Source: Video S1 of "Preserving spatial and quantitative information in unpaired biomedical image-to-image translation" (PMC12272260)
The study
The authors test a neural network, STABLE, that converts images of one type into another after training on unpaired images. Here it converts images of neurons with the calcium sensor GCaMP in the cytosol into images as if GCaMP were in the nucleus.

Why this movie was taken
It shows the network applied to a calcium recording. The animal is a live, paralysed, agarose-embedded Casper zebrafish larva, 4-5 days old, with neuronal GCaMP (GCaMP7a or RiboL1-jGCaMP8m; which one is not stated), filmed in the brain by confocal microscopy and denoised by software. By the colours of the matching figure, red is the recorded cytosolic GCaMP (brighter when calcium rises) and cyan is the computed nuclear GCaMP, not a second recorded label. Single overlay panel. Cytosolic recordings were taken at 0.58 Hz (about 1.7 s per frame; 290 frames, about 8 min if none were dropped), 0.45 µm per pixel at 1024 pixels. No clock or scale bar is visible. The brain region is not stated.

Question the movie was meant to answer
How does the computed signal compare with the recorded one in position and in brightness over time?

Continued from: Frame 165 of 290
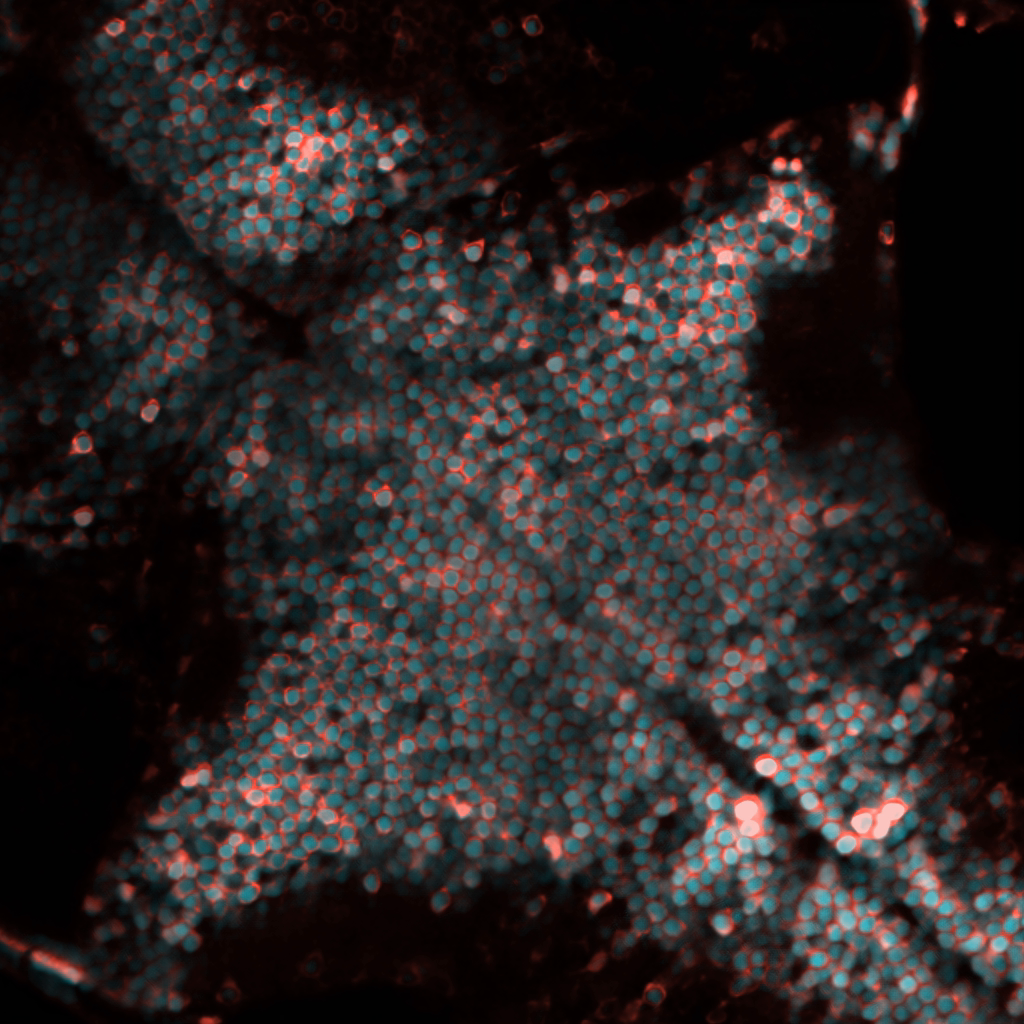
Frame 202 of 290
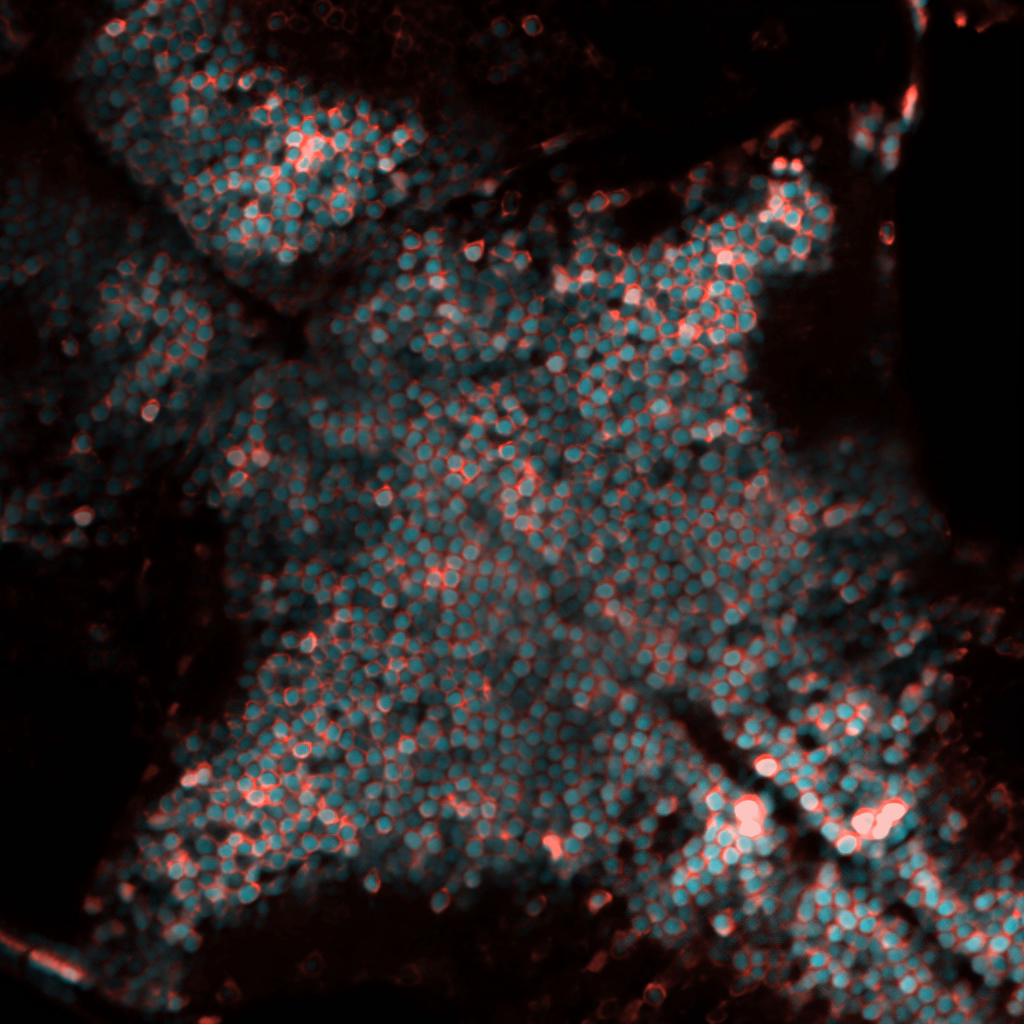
The half of the central field opposite the midline cluster now bursts. At about 286 s, within one or two sampling steps, about 20% of its neurons brighten, against 3% on the cluster's side, together with groups on both sides of the cleft; most are near rest by about 290 s. The pattern resembles the burst at about 3 s and reverses the one at 81 s, so each half of the field can be driven without the other. Several persistently bright cells beside the cleft dim slightly as it happens.

The midline cluster follows separately at about 293 s, with six in ten of its cells brighter but less than half as strongly as at 81 s. It flickers again near 300 s and settles by 303 s. As it peaks, a diffuse strip along the midline toward the cleft also brightens; it may contain neurites or out-of-focus somata sharing the cluster's drive. The isolated neuron that was bright at 283 s is dim within about 10 s, consistent with calcium clearance.

Near 341 s another small part of the opposite half rises, and by about 347 s a group across the midline from the cluster has brightened while the cluster is only modestly active.

Computed nuclei brighten with the rims in both the opposite-half burst and the cluster, but are less distinct in the strip, where there are few clear rims to fill.

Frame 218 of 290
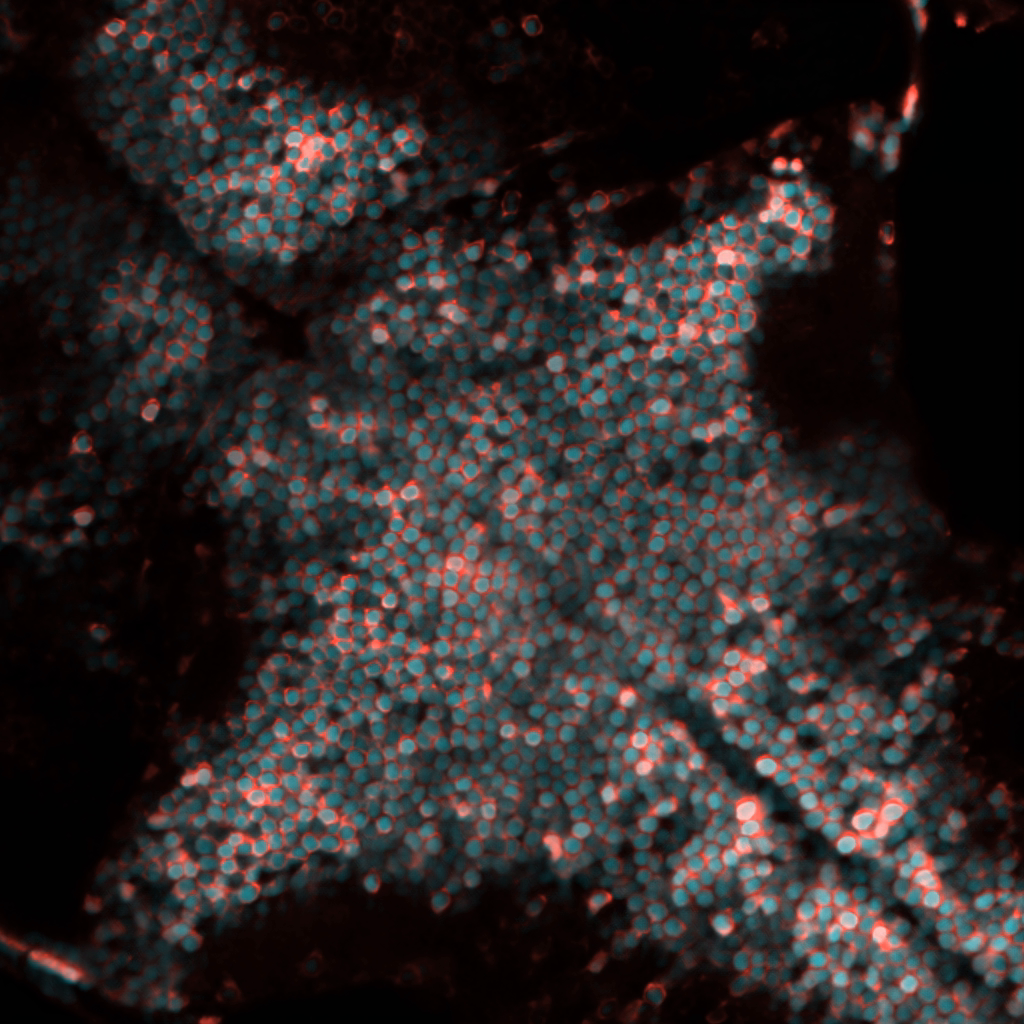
The half of the central field opposite the midline cluster bursts again, far more widely than at 3 or 286 s. Until about 369 s only modest changes occur: the small group across the midline fades by 352 s, and the diffuse midline strip fluctuates. A few cells stir at about 372 s; then, at 374 s, nearly 40% of the neurons in that half brighten, against 3% on the cluster's side. Groups on both sides of the cleft join, so the burst is one-sided in the central field and two-sided beside the cleft. Such spread suggests shared drive, perhaps a motor-related signal.

In the same step, persistently bright cells on both sides of the cleft dim by about a fifth. This weakens my view that sensor level or nuclear filling explains them: they may have been firing tonically and been silenced as others were recruited. The dimming is confined to a patch of cells around the cleft whose neighbours brighten, the cleft keeps its width, and cells do not move sideways. That favours falling calcium over a shift of the whole focal plane, though a local depth shift is not excluded.

Computed nuclei brighten within newly active rims and dim in the formerly bright cells, so the network follows opposite changes simultaneously.

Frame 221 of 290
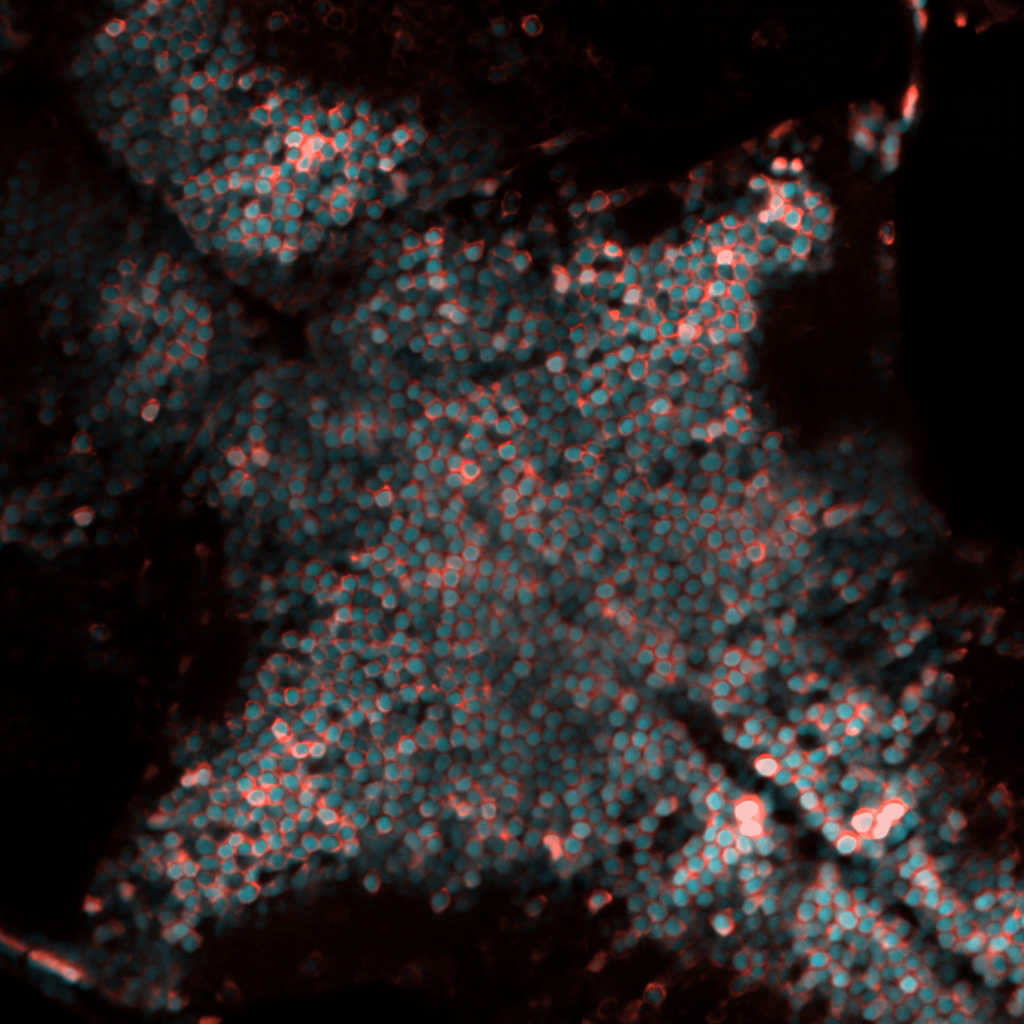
The opposite-half burst collapses within about 5 s, and the neurons return to scattered firing. Many rims in that half of the central field, and several bright somata beside the front of the cleft, lose half or more of their rise by about 376 s and most of it by 378 s, consistent with a brief shared drive ending and pumps clearing calcium. A few cells go the other way: one soma in the central field brightens by about 378 s and stays bright, and several toward the lateral tips are brighter at 379 s.

The persistently bright cells on both sides of the cleft recover most of their signal by 376 s, within one sampling step. Release from inhibition would do this if they fire tonically and resume at once. A brief local depth shift would do so too, but the neighbouring cells keep their positions and the burst cells dim on their own slower course, so nothing else here requires one.

Computed nuclei dim with the fading rims and brighten again in the recovered cells, so the network follows both, but cannot tell calcium changes from focus changes.

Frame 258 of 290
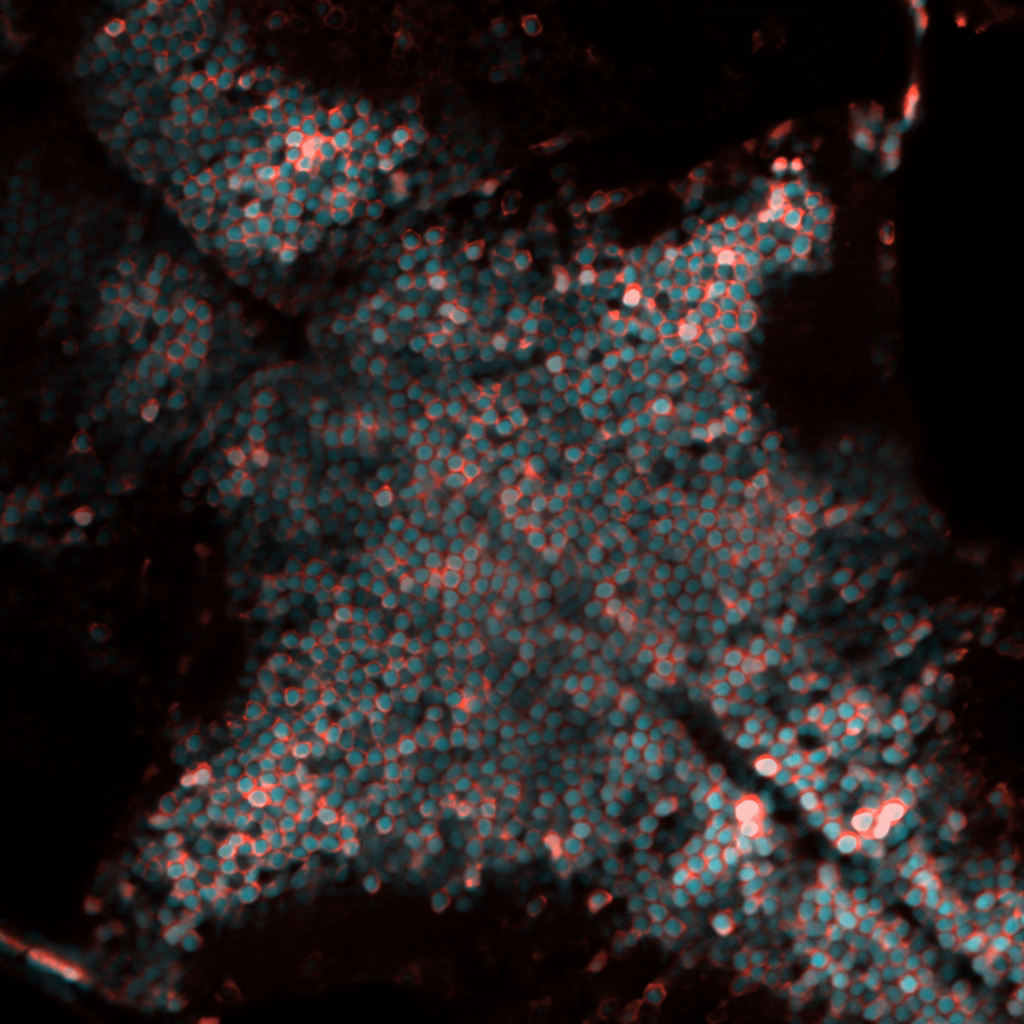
The network has settled back into sparse, cell-by-cell firing, and no burst of either half of the central field occurs through about 443 s. The clearest new event is one soma in the arm of cells leading to a lateral tip, which has flickered on and off before. Its GCaMP signal rises between about 400 and 410 s and remains mostly high to the end. More than 30 s is too long for one transient, so the neuron is probably firing repeatedly or holding raised calcium. A nearby bright soma stays bright until about 433 s, then dims by 443 s, while the soma in the central field that lit up after the burst has faded by about 390 to 400 s.

The diffuse midline strip still fluctuates, brighter near 400 and 433 s, and the midline cluster shows only weak rises. The persistently bright cells beside the cleft hold steady through this burst-free minute, so their sharp dimming goes with bursts rather than occurring at random.

In the sustained neuron, the computed nucleus brightens with its rim and stays raised, so the conversion carries prolonged as well as brief activity.

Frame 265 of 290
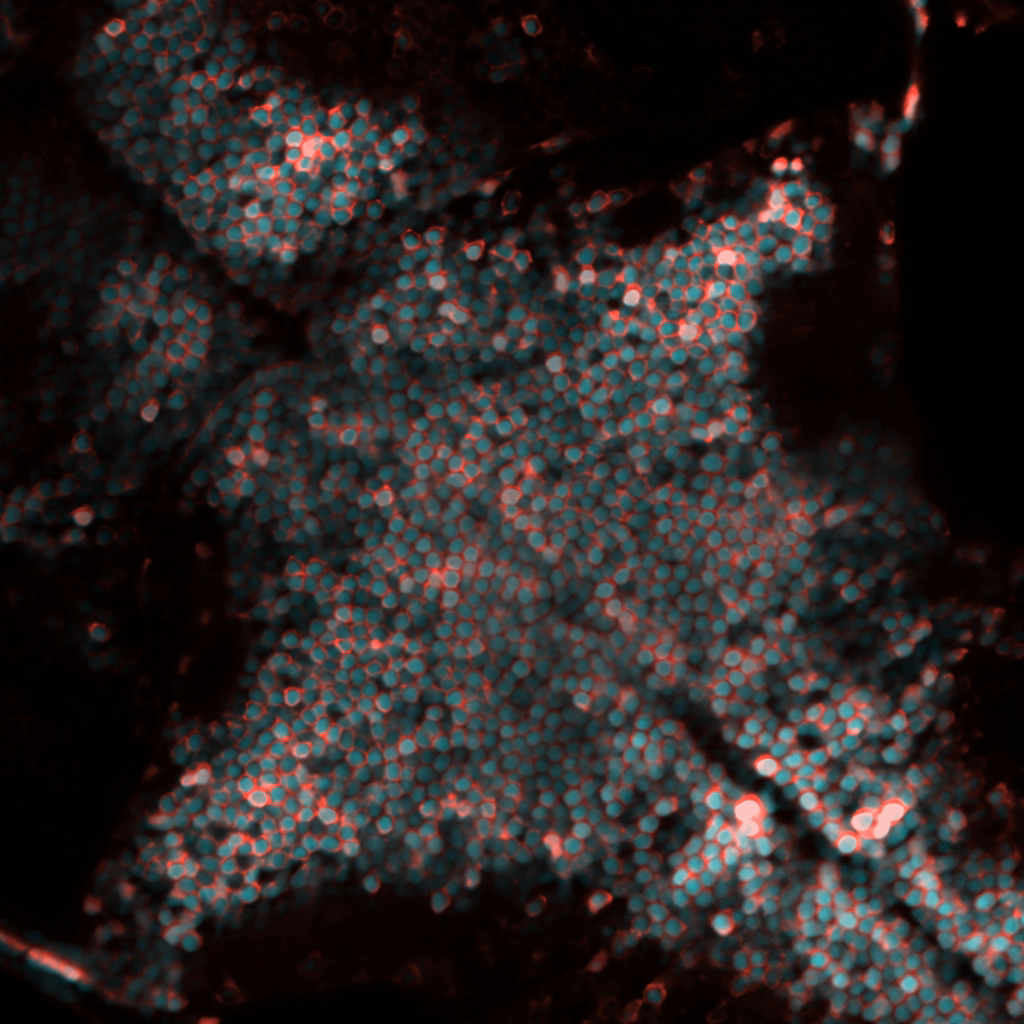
Part of the midline cluster stirs twice in quick succession. One or two of its somata brighten at about 445 s and ease by 447 to 448 s; a few more rise at about 450 to 452 s and fade by 455 s. Averaged over the cluster, the second rise is only about a quarter of the strength of the burst at 81 s, so this is partial recruitment rather than a full burst. Neighbours rising within one or two steps of each other again suggest shared input or coupling, with some cells more easily driven than others.

As this fades, other neurons take over: an isolated soma forward of the cluster is bright by about 453 s and stays so, a few cells at the front of the opposite half light up with it, and a few rims in the central field behind the cluster are brighter by 455 s. The sustained neuron in the lateral arm eases slightly but remains raised.

The computed nuclei in these cluster cells follow both rises and the dip between them, so the conversion keeps closely spaced events distinct at this sampling rate, where slower real nuclear calcium might blur them.

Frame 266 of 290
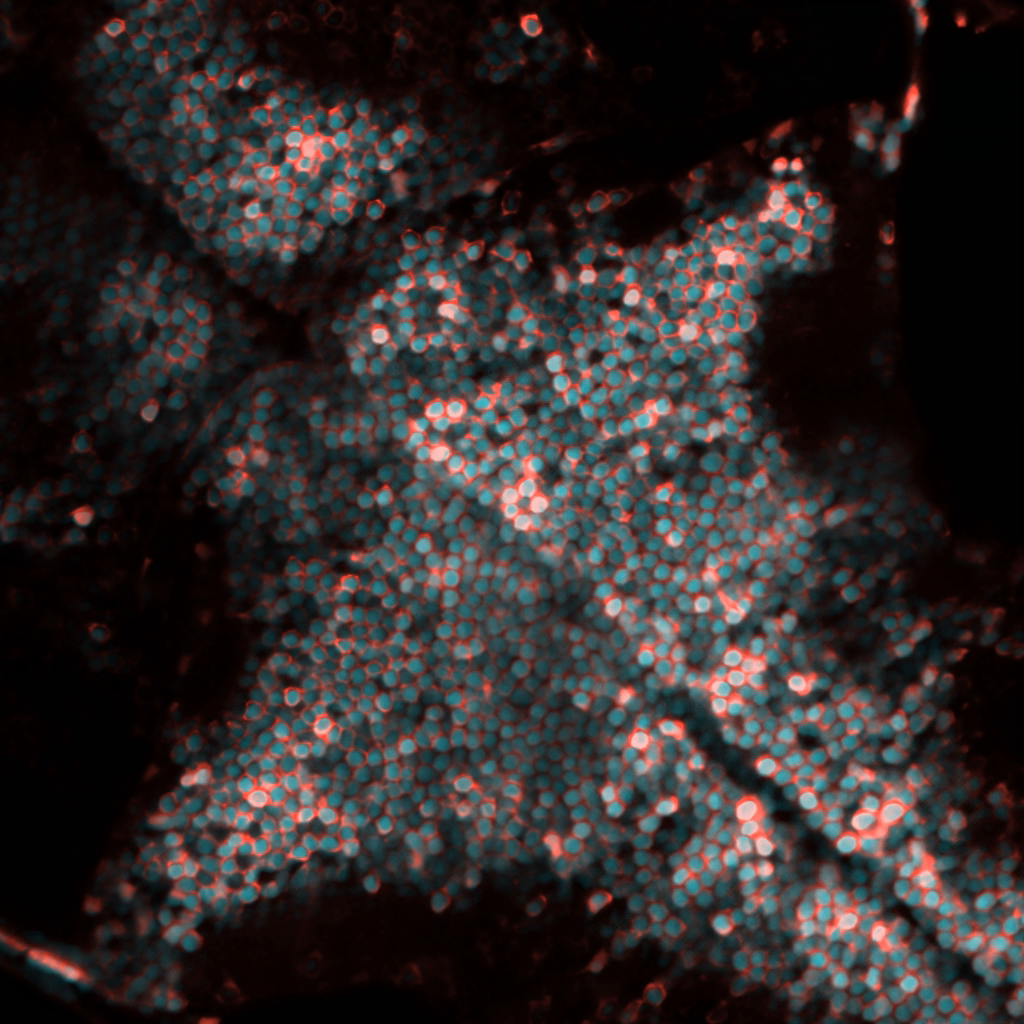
The broadest burst so far recruits the midline cluster and most of its half of the central field. Between about 455 and 457 s, the cluster's GCaMP rims brighten together with neurons at the front of the central field, others farther back on the same side and a group across the cleft. In the central field 55% of the neurons on this side respond, against 8% in the opposite half, where the typical rim barely changes. Shared excitatory drive confined largely to one side, perhaps a motor command, fits this sharp midline border. It mirrors the burst at 374 s, which favoured the other half; in other larval zebrafish, anterior hindbrain populations switch sides in this way and bias turning (PMC4841782).

The persistently bright cells beside the cleft dim again, by about a sixth, as at 374 s, although the burst is now on the other side. This pairing with bursts is unlikely to be chance. The cells hold their lateral positions and neighbours brighten, which fits inhibition, but a local depth change from attempted movement remains possible.

Computed nuclei brighten within the strongest rims and, modestly, in many neighbours. An elongated flash behind the cluster, probably a neurite or grazed soma, has no dark nuclear centre, yet the network brightens computed nuclei beneath it, by about half as much.

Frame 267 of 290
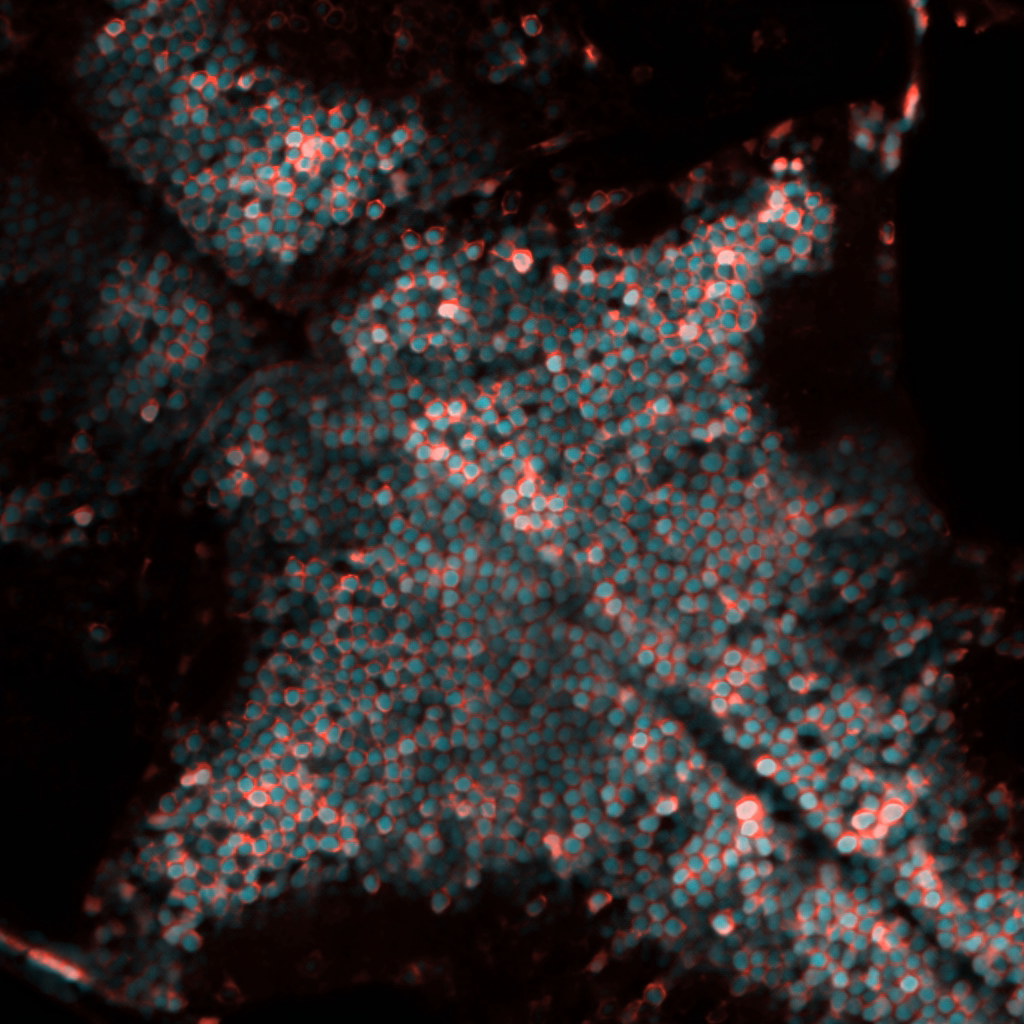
The broad one-sided burst is already breaking up within one sampling step, about 457 to 459 s. The core somata of the midline cluster dim unevenly, while two neighbours on the cluster's lateral side show brighter GCaMP rims, so calcium is still rising in some members as it falls in others. Several partners farther back and across the cleft also fade, as does a short row of rims lateral to the cluster. Neurons at the front of the central field stay raised, probably because they are still firing or clearing calcium more slowly.

One soma farther forward on the same side brightens sharply from near rest. It could be a late recruit or fire independently; one onset cannot tell.

The persistently bright cells beside the cleft show no clear rebound yet, so this step does not separate inhibition from a focus shift.

Computed nuclei reappear as distinct discs as the cluster's rims weaken, but in the newly active soma both signals merge, hiding its nuclear boundary.

